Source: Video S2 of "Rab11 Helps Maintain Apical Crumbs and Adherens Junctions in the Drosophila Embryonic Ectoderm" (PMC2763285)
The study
The authors examine how DE-cadherin (DEcad), the transmembrane protein of adherens junctions, is trafficked in two embryonic epithelia, the ectoderm and the amnioserosa, and test what the trafficking GTPases Rab5 and Rab11 do there.

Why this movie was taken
It is part of the basic description of DEcad in normal, unperturbed embryos. A living embryo expressing DEcad-GFP under a ubiquitous promoter (Ubi-DEcad::GFP) was filmed at stage 12-13 in the amnioserosa, a squamous tissue whose cells change shape strongly during germband retraction and dorsal closure. There is a single greyscale panel; white is DEcad-GFP. Spinning-disc confocal, 25°C, one image every 10 s; the file has 388 frames, about 65 min if each frame is one time point (not stated). No clock or scale bar is visible in the first and last frames; the pixel size and the embryo's orientation are not given.

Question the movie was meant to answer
Where is DEcad-GFP found in living amnioserosa cells, and does its distribution change over time?

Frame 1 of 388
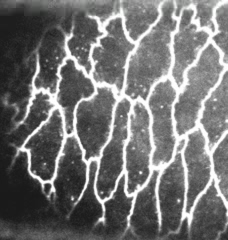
The amnioserosa is a single sheet of large, flat cells covering the dorsal side of the embryo, and adherens junctions hold its cells together. At these junctions DE-cadherin binds its counterpart on the neighbouring cell and, through β- and α-catenin, couples to cortical actomyosin. The junctions must hold while the cells change shape during germband retraction and dorsal closure. In other epithelia, endocytosis through Rab5 compartments and recycling through Rab11 compartments renew junctional cadherin; this movie asks where DEcad-GFP sits in the unperturbed tissue and whether that changes over time.

At the start the sheet is intact, with DEcad-GFP concentrated in a continuous belt around the cells. Most cells are elongated along a shared axis. Many long contacts are fairly smooth, whereas several others are jagged or wavy, which suggests slack membrane or uneven pulling, though one frame cannot measure tension. The contacts are near saturation, so small differences in junctional cadherin would be hidden.

A smaller pool lies away from the contacts: scattered puncta in many cells, over a diffuse haze, with short spikes projecting from some junctions. The puncta are probably trafficking vesicles, but a still image cannot distinguish endocytic, recycling and newly made cargo, or small surface clusters.

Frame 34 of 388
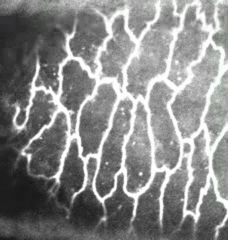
Over about five and a half minutes the amnioserosa cells reshape one another while their adhesion belt stays continuous, and I see no clear neighbour exchange. The upper-central cell loses about a sixth of its apical area as its jagged contact straightens and shifts inward, while the neighbour across that contact gains about a quarter. A long contact in another cell bends into a kink. Near that kink, a spur on one side of a narrow cell tip extends across to the other side contact and closes the tip off as a small ring; the side contacts themselves do not meet. Such reciprocal area changes fit actomyosin pulling unevenly on shared junctions; pulsed contraction is known in this tissue, but this interval shows no full cycle.

The punctate DEcad-GFP pool is partly dynamic: a bright cluster near the sheet's lower-left margin disappears and another gathers in an upper cell, whereas one bright punctum in the central cell stays almost in place. A second bright punctum, in a cell near the lower margin, drifts toward a long contact and dims to a small bump beside it. The dimming lower-left contacts and stronger haze may reflect focus or exposure, so they do not establish junctional loss.

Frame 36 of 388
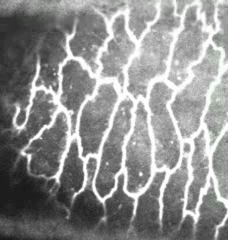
The sheet holds its arrangement over these 20 s: the adhesion belt is continuous, the same cells stay in contact, and the pinched-off ring persists. Reshaping of whole cells therefore runs over minutes here, while smaller membrane features change within tens of seconds.

The clearest change is in the narrow tip of the upper-central cell, wedged between two converging contacts. A short DEcad-GFP spike at the corner of one contact lengthens and arches toward the opposite contact, so that the tip now looks almost partitioned into a small pocket. This is probably a membrane fold or protrusion carrying cadherin as the tip narrows; a new junction is less likely on this evidence, and a fold moving into focus could look the same.

Most of the larger puncta, including the brightest in the central cell, barely move. They may be tethered or slow compartments, although rapid exchange of DEcad-GFP through them would not be visible.

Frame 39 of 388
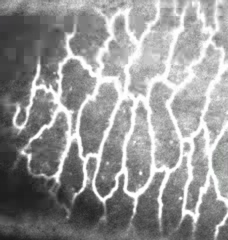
The amnioserosa cells keep their shapes and neighbours over these 30 s, and the DEcad-GFP belt and the small pinched-off ring persist, consistent with whole-cell reshaping taking minutes.

In the narrow tip of the upper-central cell, the arch that nearly closed off a pocket is hard to make out. Haze peaks between these two moments and still blurs the contacts on either side, so this is not evidence that the membrane fold was lost.

The brightest punctum in the central cell stays in place, again suggesting a slow or tethered compartment. In a cell near the sheet's lower margin, the punctum that was bright at the start and then dimmed to a bump against a long contact is again a separate bright spot just off that contact. Because it existed before it touched the contact, it is better read as a compartment that moved close to the junction, or changed depth there, than as cadherin newly leaving it.

The brief rise in haze hid most small puncta, so the earlier disappearance of a cluster is weaker evidence for trafficking than I suggested.

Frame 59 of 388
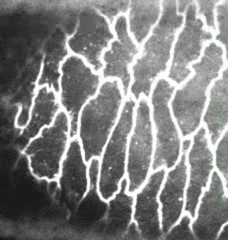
The upper-left oval cell keeps expanding, gaining roughly a tenth in apical area over about 3 min 20 s, while the amnioserosa cells keep their neighbours and a continuous DEcad-GFP belt. The upper-central cell, which had been narrowing, reaches its smallest size and stops shrinking. The strand that closed off the small ring fades and the space narrows to a slit, so that ring was a temporary membrane bridge across a cell tip. Such local changes fit shifting actomyosin tension, although myosin is not labelled here.

The punctate pool now shows different lifetimes. The brightest punctum in the central cell persists at first, then shifts slightly, dims and is gone within about 50 s, while a punctum in the adjacent cell stays visible. Focus drift alone is therefore a poor explanation; the compartment probably moved deeper, fused or dispersed, so "slow or tethered" described only a phase of its life.

The punctum beside the long contact near the lower margin remains there throughout, which favours a docked compartment or membrane-attached cluster. The upper-cell puncta reappeared once focus recovered, confirming that their absence was not biological.

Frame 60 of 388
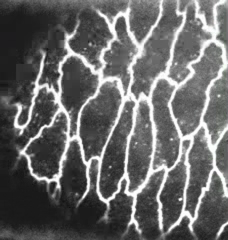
The amnioserosa cells keep their shapes, neighbours and continuous DEcad-GFP belt over these 10 s, as expected if whole-cell remodelling takes minutes. The haze drops in many cells at once while the small puncta sharpen. A shift in focus or image compression explains this better than a coordinated clearance of cytoplasmic cadherin, so the haze cannot be used to measure the intracellular pool.

With less haze, more of the punctate pool can be seen: discrete spots now stand out in several cells on the side of the sheet away from its dim edge, including one near a long contact. They may have been present but hidden, so they are not evidence of new endocytosis. The punctum beside the contact near the lower margin persists, again fitting a docked compartment or membrane cluster.

Below the lower-left cell, two narrow DEcad-GFP loops already faintly present become clearer. They are probably folded membrane or slender cell ends where the sheet curves away, rather than junctions assembled within 10 s.

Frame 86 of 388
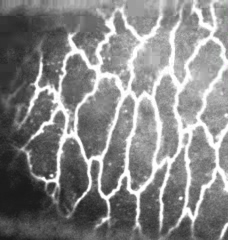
The amnioserosa cells redistribute width along shared contacts over these 4 min 20 s while keeping their neighbours. The elongated central cell gains about 14% in area as its contact with the adjacent narrow cell bows outward. That cell's far contact straightens and shifts the same way, and the next cell narrows at mid-length, losing the kink in its zigzag upper contact. This progressive, linked change fits uneven actomyosin pulling transmitted through the DEcad belt, though passive stretch from neighbours could also contribute.

Just above the central cell's pointed end, in the cell above, an elongated DEcad-GFP structure appears against the contact and stands there as a short finger for almost 3 min. It then splits within 10 s into two puncta: one stays beside the contact and the other moves steadily inward over the next 30 s. This looks like fission of a junction-associated tubule, membrane finger or endosome, and the outward-to-inward order favours cadherin leaving the contact. The structure's first connection to the junction is not resolved, so a compartment that docked and then divided remains possible. The punctum near the lower margin persists.

At the sheet's lower-left edge, a rounded cell end comes into view, supporting curvature out of the focal plane rather than new junction assembly.

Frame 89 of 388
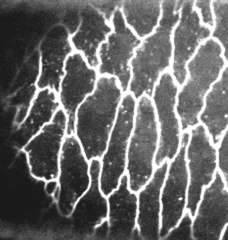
The amnioserosa cells hold their shapes, neighbours and continuous DEcad-GFP belt over these 30 s. The haze surges, then falls across all cells together while contacts and puncta sharpen, so a change in imaging conditions, probably focus, explains this better than rapid clearing of cytoplasmic cadherin.

The clearer view shows how much DEcad-GFP lies in small puncta. They are numerous in the upper-left cells and often cluster near contacts and vertices, whereas the oval cell beside them has few in its interior. This could reflect different trafficking loads, but a small difference in cell height would also shift vesicles out of the imaged plane. Several puncta again lie above the central cell's pointed end, supporting the view that the earlier fading was optical. The bright punctum near the lower margin persists.

An upper-left cell now shows a faint, rounded end closing its outline, probably an existing border curving with the sheet. The spikes on the jagged contact below it remain, so these membrane irregularities can last at least tens of seconds.

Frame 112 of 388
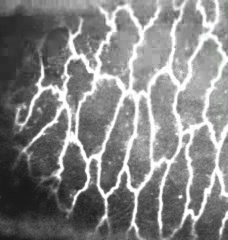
The central elongated amnioserosa cell now narrows, losing about a fifth of its area, and its neighbour gains as much, largely reversing the earlier exchange. Their shared contact, which had bowed outward, flattens back over these 3 min 50 s without breaking the DEcad-GFP belt. This widening and then narrowing resembles the shape oscillations known in this tissue, though one reversal does not establish a rhythm and a pull from the neighbour could also cause it. The oval upper-left cell also shrinks by a fifth. The slender neck below it tightens, and the short contact that ends the neck shortens and crumples into folds, as if its two ends were drawn together faster than junctional membrane was removed.

In the lower-left cell, the outer and lower contacts fade steadily while the inner contact stays bright, and the loops just below it blur into indistinct strands. Puncta in the cell above stay sharp through most of this, so the sheet's edge probably curves or sinks out of focus; local junctional loss remains possible. Those puncta rearrange between views, unlike the persistent one near the lower margin. Their late fading accompanies a tissue-wide haze and is probably optical.

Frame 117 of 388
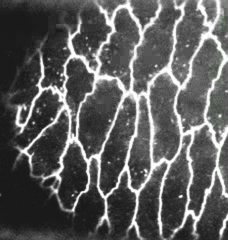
The amnioserosa cells keep their shapes, neighbours and DEcad-GFP belt over these 50 s, and the lower-left cell proves to have kept its junctions. Its outer and lower contacts sharpen step by step, and the loops below it reappear in their old place while the haze falls across the sheet. This gradual, tissue-wide recovery fits returning focus, so I withdraw the possibility of local junctional loss.

The clearer view again reveals many puncta beside contacts in the upper-left cells, while the oval cell among them still shows few. That repeated contrast supports a real difference between cells, although cell height could still explain it.

A tight cluster of puncta emerges near the lower end of a narrow central cell, close to its side contact. It could be gathering endocytic or recycling compartments, but its appearance coincides with refocusing, so its origin remains open. The punctum near the lower margin persists, again fitting a long-lived compartment or membrane cluster.

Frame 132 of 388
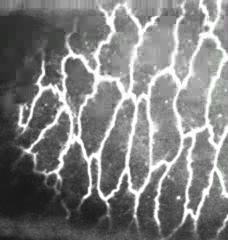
The lower-left amnioserosa cell and the broad cell beside the oval cell now contract, each losing about a tenth of its area over these 2 min 30 s, while the upper-left oval cell re-expands by about a tenth. The central elongated cell has stopped shrinking and sits at its smallest size; its domed neighbour still widens slightly, and the kinked contact between them straightens. Cells in one continuous DEcad-GFP belt are thus at different phases, some contracting as others recover. This fits unsynchronised actomyosin contraction, but pulls or pushes between neighbours would look the same. At the lower-left edge, the flattened loop below the lower-left cell rounds up and stays round, so these small membrane-bounded spaces also change shape.

A punctum becomes clear in the domed cell and remains visible as the haze rises, so it probably moved into the imaged plane or assembled there. A diffuse DEcad-GFP patch beside that cell's contact also brightens, perhaps a tilted membrane fold. The cluster in the narrow central cell fades, as do contacts and puncta at the lower-left edge, while upper-left puncta stay visible longer. Uneven focus could explain this order, so neither vesicle dispersal nor junction loss is established.

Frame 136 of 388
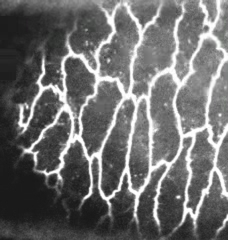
The amnioserosa cells hold their shapes, neighbours and continuous DEcad-GFP belt over these 40 s, and the rounded loop below the lower-left cell stays open. The lower-left contacts stay bright and continuous, so their earlier fading was optical rather than junctional loss.

As the haze falls, puncta sharpen again in the upper-left cells, mostly near contacts, while the oval cell among them still shows few. A small group of puncta also emerges near the lower end of the narrow central cell, about where the faded cluster lay. That favours a compartment returning to view over dispersal and reassembly, though new arrivals are possible.

The punctum in the oval cell farther inside the sheet instead dims as others sharpen, so it probably moved in depth or lost cadherin. The one near the lower margin persists. Fine spikes now fringe several contacts, including the narrow neck, perhaps membrane folds or short protrusions carrying cadherin, clearer because of focus.

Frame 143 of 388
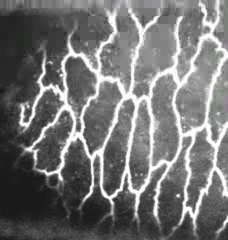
The amnioserosa cells keep their shapes, neighbours and continuous DEcad-GFP belt over these 70 s, while a spell of sharper focus shows more of the intracellular pool. Many cells contain discrete puncta, often near contacts and vertices. Several hold their positions for tens of seconds, including a pair inside the cell beside the small ring and one next to that cell's inner contact. These are probably slow or docked compartments, although cadherin could still exchange through them. The upper-left oval cell remains nearly empty even in the clearest views, which strengthens the case for a real difference in trafficking or in vesicle depth.

Below the lower-left cell, a rounded loop and a narrow slit lie side by side, and a faint DEcad-GFP contact closes the lower end of the neighbouring cell. Its fading as the haze returns fits a border curving out of focus. The clipped contacts at the sheet's upper edge coincide with severe compression, so they do not indicate junction loss.

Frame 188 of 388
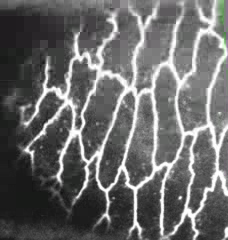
The upper-left oval cell expands a little further, then contracts by about a fifth over the last 5 min or so of these 7.5 min, and its once smooth upper contact buckles into a sharp zigzag. The DEcad-GFP belt stays continuous, so the cell probably shrinks faster here than it removes junctional membrane, leaving slack that crumples. A push from neighbours could also buckle it. At the end of its neck, the short contact with the cell below shrinks to about half its length and thickens, perhaps because its membrane folds up. The narrow central cell instead gains about a quarter in area, chiefly toward its lower end, showing that neighbouring cells are not contracting in step.

Three puncta near that widening cell's lower end give way to one brighter spot, which lasts until about 5 min and is gone by the end. Fusion or clustering of cadherin compartments is possible, but movement in depth would look similar; the punctum near the lower margin stays bright, so general defocus is unlikely.

The lower-left cell's lower contact and the loop below it fade, while forked junctions at the lower margin become clearer. The sheet is probably tilting or shifting over the curved embryo, although local junction loss remains possible.

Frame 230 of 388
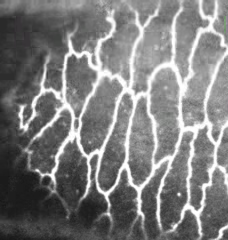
The upper-left oval cell re-expands over these 7 min, reversing its contraction with a gain of more than a fifth in area. The zigzag in its upper contact widens with it but does not straighten, so the fold left by the contraction persists while the cell relaxes. At the neck below it, a small pocket closed off above by a fine DEcad-GFP strand slims to a narrow lens, and the contact beneath stays very short. The domed central cell also broadens, mostly at its top, as its inward-curving far contact straightens and the next cell narrows. These reversals fit asynchronous actomyosin pulsing, though stretch by neighbours could contribute.

The belt stays continuous. The lower-left cell's lower contact and loop return early in the interval, so their fading was optical and I withdraw the possible junction loss there. Late on, a straight contact near the lower margin turns wavy, probably from local contraction, although tilt could foreshorten it.

Small puncta become harder to see as haze rises. The bright punctum near the lower margin persists, changing from elongated to compact, perhaps two apposed compartments merging or one rotating.

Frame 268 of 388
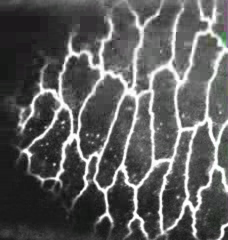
The amnioserosa cells reverse and extend their earlier exchanges of width over these 6 min 20 s, with the DEcad-GFP belt unbroken. The domed central cell briefly widens, then narrows by about a seventh as its far contact bows back inward. The upper-left oval cell broadens by a further tenth or so, then levels off, with its upper contact still zigzag, and the neck below it loses its strand and stays open. The lower-left cell also expands by about a tenth, straightening its wavy lower contact as its shared contact pushes into the neighbour. Asynchronous contraction and stretch fit this best, though force is not measured.

The long-lived punctum near the lower margin is bright early, dims near mid-interval and stays weak in the same place, just as puncta elsewhere sharpen. General defocus is therefore unlikely; it probably moved in depth or lost cadherin. Meanwhile a bright punctum in the lower-left cell persists for about 3 min, and several appear in the cell beside the upper-left oval cell. Falling haze may simply reveal those. The oval cell's upper part still looks empty, but faint grains now show near its lower end, which weakens the idea that it simply lacks a trafficking pool.

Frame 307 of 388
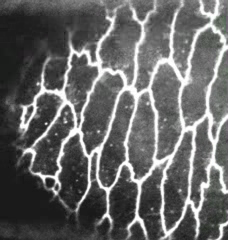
The upper-left oval cell contracts again, losing almost a quarter of its area in the first 3-4 min of these 6 min 30 s, and then begins to re-expand; its upper contact stays sharply zigzag. This is its third contraction, and its smallest sizes lie about 13-18 min apart. That suggests a slow, roughly repeating oscillation if the 10 s interval holds, well above the 1.5-6 min known from dorsal closure [PMC4656187]. The lower-left cell gives width back to its neighbour, while a central cell widens as its contact with the domed cell bows outward, so neighbours are not in step.

In that central cell, several bright puncta appear near the lower end about 2 min in and mostly fade within 1-2 min, while a row in the broad cell next to the oval cell lasts several minutes. The oval cell itself now holds a grainy patch with puncta near its lower end, so it is no longer nearly empty. The punctum near the lower margin brightens again mid-interval, then dims, favouring movement in depth.

Loops and a V-shaped border below the lower-left cells sharpen, probably as the curved sheet re-enters focus. The contact at the end of the oval cell's neck has shrunk almost to a point.

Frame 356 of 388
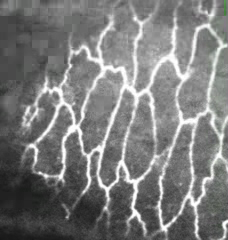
The amnioserosa sheet keeps exchanging width between neighbours over these 8 min 10 s. The upper-left oval cell recovers by about a sixth of its area in the first 6 min, then starts to shrink again; the fine folds in its upper contact merge into a broader wave without straightening. The two cells flanking the long, nearly straight contact both widen at mid-length over the same 6 min, one by about a fifth and the other by about a quarter, and then begin to narrow. The domed cell instead loses about 7% of its area. Unsynchronised actomyosin pulling still fits.

Beneath the domed cell, a neighbouring cell's thin tip opens as a slit between two contacts. The domed cell's contact there then looks unusually faint, perhaps from tilt or focus; local DEcad loss is possible but not established.

The punctum near the lower margin brightens again and persists for minutes, favouring a long-lived compartment. Its final fading accompanies rising haze and softer contacts, so it is probably optical. The small rings at the lower-left edge flatten, beginning before that blur. The neck contact below the oval cell stays almost a point.

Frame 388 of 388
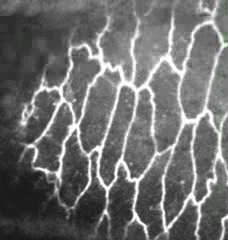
The amnioserosa keeps exchanging area between neighbours over these 5 min 20 s. The cell on the outer side of the domed cell regains about 10% as their shared contact bows into the domed cell. The narrow cell beside the central cell shrinks for 2 min, then recovers by about an eighth as the central cell narrows at mid-length. The lower-left cell narrows slightly toward its lower end. These changes again fit unsynchronised contraction without a completed neighbour exchange.

Beneath the domed cell, the neighbour's slit-like tip widens into a wedge. The domed cell's faint lower contact is bright within 50 s and remains continuous, so I withdraw the possible local DEcad loss there. The adjacent cell's lower border also reappears, as expected from focus. The contact ending the oval cell's neck is now too short to resolve, so four cells seem to meet at one point.

The punctum near the lower margin sharpens again and persists, supporting a long-lived compartment. Across the movie, DEcad-GFP stays mainly in a continuous junctional belt with a smaller, changing punctate pool; the belt deforms over many minutes in slow, out-of-step oscillations, but trafficking routes and junctional turnover remain unresolved.

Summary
Amnioserosa cells form one flexible sheet, joined by adherens junctions in which DE-cadherin links neighbouring membranes and, through catenins, their contractile cortices. Throughout the roughly 65 min (at 10 s per frame), DEcad-GFP kept marking a continuous belt while cells swelled and shrank by about 20-40% of their area, out of step with their neighbours. The upper-left oval cell was largest near 11, 26, 43 and 57 min and smallest near 18, 31 and 49 min. Several other cells also varied mainly over 10-25 min. This is slower than the 1.5-6 min pulses known in dorsal closure [PMC4656187]; oscillations there start slower and speed up with age, so an earlier stage may explain part of it, but the frame interval should be confirmed. Actomyosin probably drives the changes, though neither myosin nor force was measured. The six best-tracked cells together showed no large net contraction. I saw no completed neighbour exchange, but the contact between the oval cell and the cell below its neck shrank from about 9 pixels to about 2, an apparent four-cell meeting point. Puncta appeared, clustered, split and faded over seconds to minutes, though focus drift explains many of these changes. Apparent junction losses at the curved edge reversed with focus.

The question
The movie answers this partly. Location is clear: DEcad-GFP is mainly in a continuous junctional belt, with a smaller pool in puncta, often near contacts and vertices, plus diffuse haze. Frames 1, 60 and 117 show this best. Distribution changes in two ways: the belt bends, straightens and crumples with cell shape (frames 117, 230, 388), and puncta come and go. The best candidate for cadherin leaving a junction is an elongated structure against a contact that split in two, one half moving inward (frames 63-84). Net transfer between junction and cytoplasm is not shown: contacts are near saturation, haze follows focus, and the structure's origin from the junction is not resolved. The puncta's compartments are unidentified.

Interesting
1. Buckling depends on more than cell size. The oval cell's upper contact stayed straight through its contraction at 11-18 min, buckled during that at 26-31 min, and stayed buckled when the cell re-expanded (frames 109, 188, 255). Slack may build up when membrane removal lags; blocking Rab5 ruffles junctions during dorsal closure [PMC6291457]. The persistence is clear, the cause uncertain. Test: image myosin and membrane together and compare folding when endocytosis is blocked.

2. One punctum in a cell near the lower margin can be followed near the same place for essentially the whole movie, through several dim spells (frames 1, 60, 117, 230, 388), while others last minutes. It could be a docked endosome or a stable cadherin cluster. Persistence is likely; stability of its contents is unknown. Test: take z-stacks with Rab5, Rab11 and lysosomal markers, and photobleach it to measure exchange.

3. The vanishing contact at the oval cell's neck may be a stalled neighbour exchange, which would be unusual: none was found during dorsal closure apart from cells leaving the sheet [PMC10775355]. Shortening is clear; whether the contact is truly lost is not, and tilt could hide it. Test: image longer, in z-stacks, and ask whether a new contact grows.

